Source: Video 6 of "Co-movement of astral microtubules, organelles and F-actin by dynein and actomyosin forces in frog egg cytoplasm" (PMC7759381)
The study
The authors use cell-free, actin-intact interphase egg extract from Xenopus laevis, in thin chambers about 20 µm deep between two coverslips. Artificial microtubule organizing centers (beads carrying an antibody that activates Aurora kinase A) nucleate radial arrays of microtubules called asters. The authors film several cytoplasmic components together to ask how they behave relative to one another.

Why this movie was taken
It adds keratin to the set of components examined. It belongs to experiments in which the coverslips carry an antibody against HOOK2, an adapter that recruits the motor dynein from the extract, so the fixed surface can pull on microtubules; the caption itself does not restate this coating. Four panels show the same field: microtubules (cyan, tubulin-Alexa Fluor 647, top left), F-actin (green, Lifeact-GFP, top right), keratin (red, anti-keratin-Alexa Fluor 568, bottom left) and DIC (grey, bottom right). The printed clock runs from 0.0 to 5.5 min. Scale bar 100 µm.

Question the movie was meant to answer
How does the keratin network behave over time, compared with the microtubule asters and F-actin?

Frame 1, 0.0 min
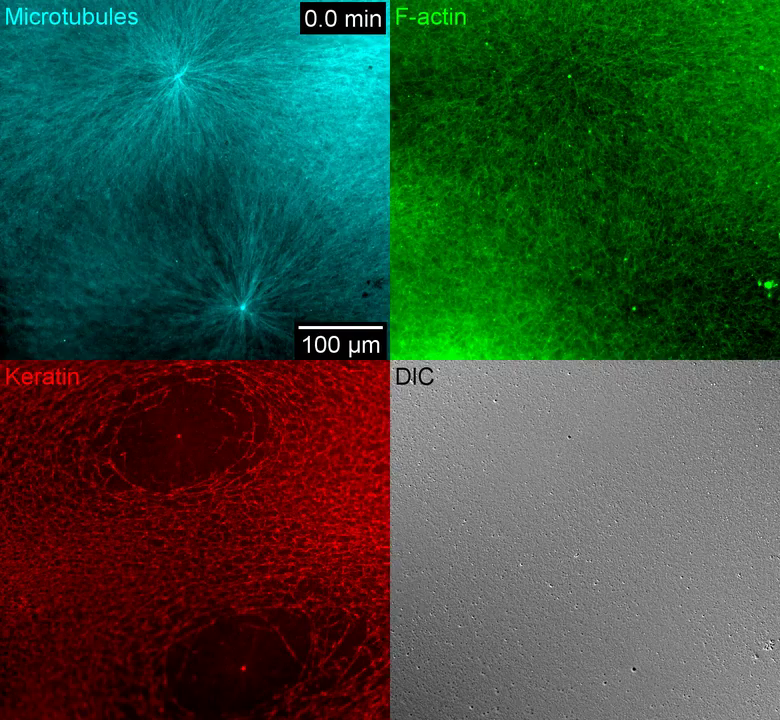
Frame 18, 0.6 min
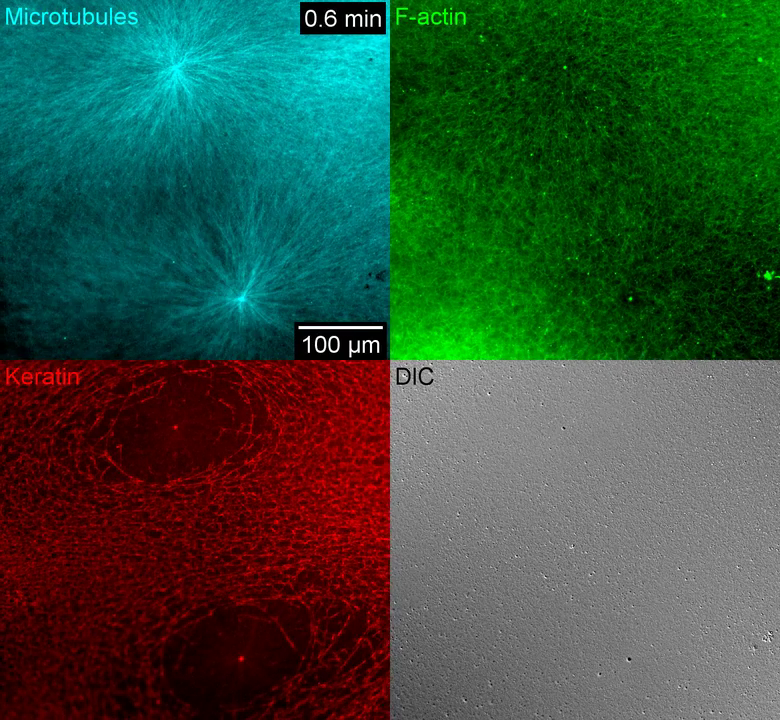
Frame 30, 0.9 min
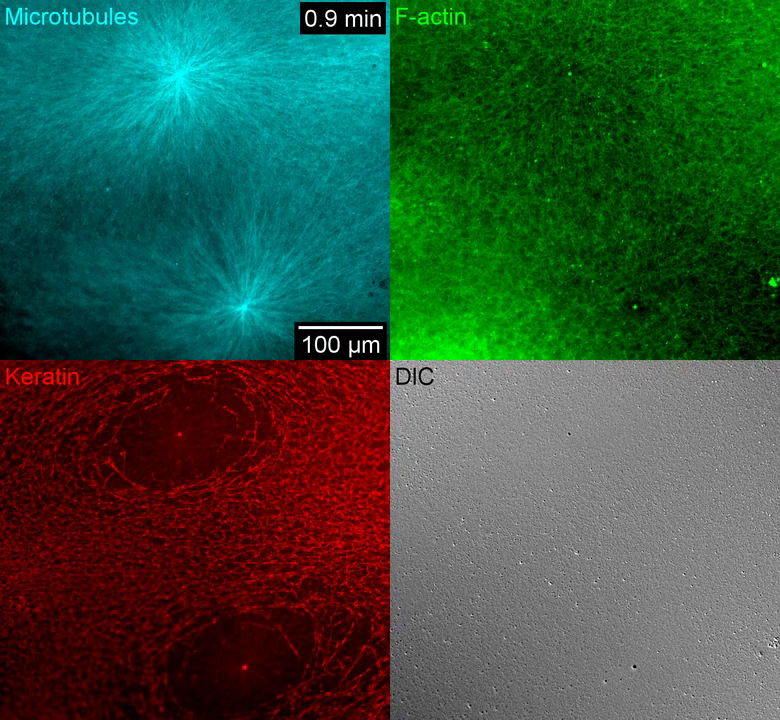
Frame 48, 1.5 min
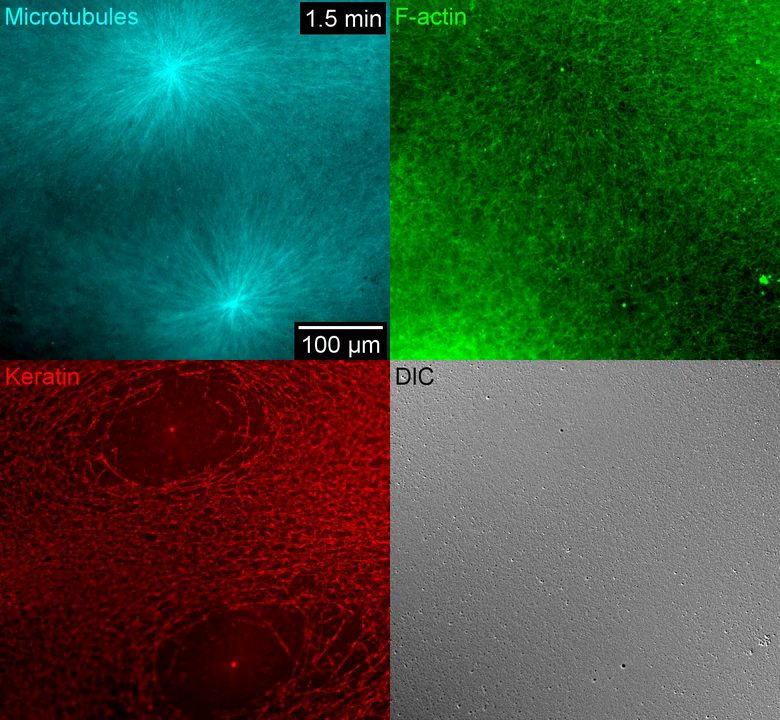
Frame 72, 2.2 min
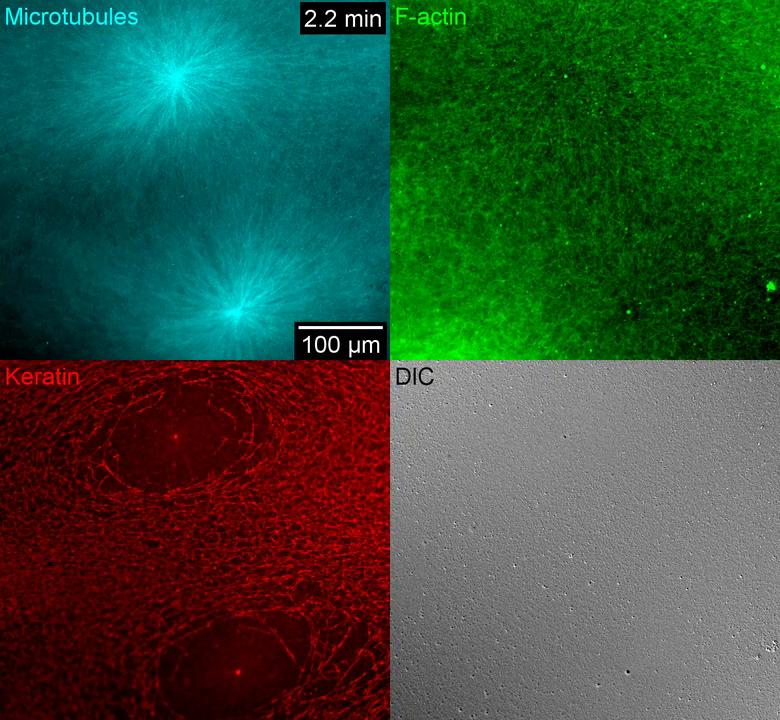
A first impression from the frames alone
The whole cytoplasm oscillates with a steady beat of about 1.15 min and a growing stroke. Seen: microtubules, keratin, F-actin and DIC particles swing together through nearly five cycles. The stroke rises from about 11 to 16-19 µm, and one side of the field moves about a third less. The background describes no rhythm. Established: opposing teams of force-producing motors can make spindles and centrosomes oscillate. Inference: dynein on the glass acting on an elastic composite gel could produce a collective oscillator hundreds of micrometers across, with keratin as part of the elastic load. A stroke that grows argues against passive recoil. A periodic chamber flow or a mechanical disturbance is still possible, because the two asters move almost in phase.

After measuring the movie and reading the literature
Frog egg cytoplasm circles on motor-coated glass
On glass carrying the motor dynein, a patch of frog egg cytoplasm holding two microtubule asters circles once about every 69 seconds; the paper already reports such circling, and what it leaves out (neighbours in step, circles that grow) was seen here in one movie and not in the other one long enough to compare.

The movement is real, but its cause could not be tested here: none of the opened movies pairs this field with dynein inhibition, uncoated glass, or loss of keratin or actin. The movie holds 60 real time points. Both aster centres, the debris and the field in all four channels share one period, 68.5 s in a joint fit (95% 67.2-69.5). The first reader saw a swing; tracking shows a drifting clockwise circle, about 4.75 turns for the lower aster and the debris. The upper aster's path flattened to nearly a line for about one cycle, and turned only 3.8 times.

The stroke grows: clockwise diameter rises from 7.9 to 10.6 to 13.7 µm in successive thirds, the same in F-actin and DIC. Single strokes are irregular, level off after about 3.4 min, and the lower aster's last stroke is close to its first. The left side moves about a quarter to a third less on average, mainly early: spread across the field falls from 13% to 4%. The beat is not strictly steady, going from 71.5 to 66.5 s. The two asters stay nearly in phase.

Artefact is unlikely. Early strokes differ twofold across the field and the asters slowly separate, which a shaking stage cannot give. All three HOOK2 movies examined circle, though Video 7 covers only half a turn. Video 2, with no such coating described, has no comparable 69 s motion. No glass-fixed mark was found to settle it directly.

The paper reports the main result: circular movement on HOOK2 coverslips in more than 10 experiments, blocked by p150-CC1, called an instability and deferred. Figure 4 plots the orbit, speed and co-moving networks; Figure 5 and its supplement show arcs. Keratin as elastic load is not tested by the movie.

What I did not find in the paper is two neighbours circling together in an orbit that grows and evens out. That was seen in one movie. Video 5, the only other one long enough, shares the period at about twice the orbit but goes against the rest: its strokes do not grow, and its left edge, where other asters enter, is far out of phase with the tracked aster. So collective locking is not general on this evidence. The closest model opened, antagonistic force generators at a spindle pole, is one-dimensional. A wide field with several asters, filmed from onset with a mark on the glass and with a dynein inhibitor, would decide.

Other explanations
1) Stage or focus motion, or an instrument rhythm: about 3%. For: nearly the same period (69 and 70 s) in two movies; almost uniform motion late on; no usable glass-fixed mark found (time-median DIC keeps about 17% of single-frame contrast, near the 13% expected from averaging 60 frames; a check, inference). Against: strokes differ twofold across the field in the first half (5.5-11.0 µm), MTOC separation rises from 290 to 305 µm, Video 5 has a local pattern with varying phase, and p150-CC1 blocks the motion.
2) Passive chamber flow or elastic recoil: about 3%. Recoil should decay, but the diameter rises. The slow leftward drift may be flow.
3) Two asters locked to each other through the gel, or both carried by one larger domain: not distinguished, about even.
4) Growth is local variation or changing motor engagement: about 50%. For: 1 of 2 movies, irregular strokes, plateau after 3.4 min. Against: all three channels mapped by thirds show the same rise, over the whole field.

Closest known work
Nearest: PMC7759381, the source paper (opened, passages): same circling, co-movement and dynein dependence. Left as new: growth, rounding and two-aster synchrony in Video 6, in one movie.
PMC11297845 (opened, passages): model of spindle-pole oscillation from antagonistic cortical force generators, after Grill et al. 2005; same kind of motor-driven oscillation, but one-dimensional, one pole, in a cell.
PMC5946106 (opened, passages): Dictyostelium centrosome and microtubule array travel at up to 2.5 µm/s when dynein is impaired, partly by pushing; no periodic circling in the passages read.
PMC10627822 (opened, keyword passages): dynein-dependent aster spacing; no oscillation found.
PMC13640693 (opened, keyword passages): later frog cytoplasm gel work; no aster oscillation found.
PMC7616086 (not opened; abstract opening only): swirling microtubule instability with streaming, different geometry.
No follow-up on the circular instability was found in 10 searches, which cover only openly licensed titles and abstracts.

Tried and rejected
Repeated frames: each time point is held about three file frames, so 60 samples, not 179. Channel lags first looked like slip; their even 1.4-1.5 s steps match sequential exposure. Fixed marks on the glass: median-image search in DIC and F-actin gave nothing usable. Dark-blob tracks in Video 5 were not relied on, because one drifted along a smooth path with almost no vertical motion; PIV replaced them. The first Video 7 tracker failed; the second is trusted only for its later points. Fixed handedness was dropped: Videos 5 and 6 are clockwise on screen, but the Video 7 arc runs the other way. 'Whole cytoplasm in step' was narrowed to this field because of Video 5. A period independent of orbit size was weakened: within this movie the period does shorten.

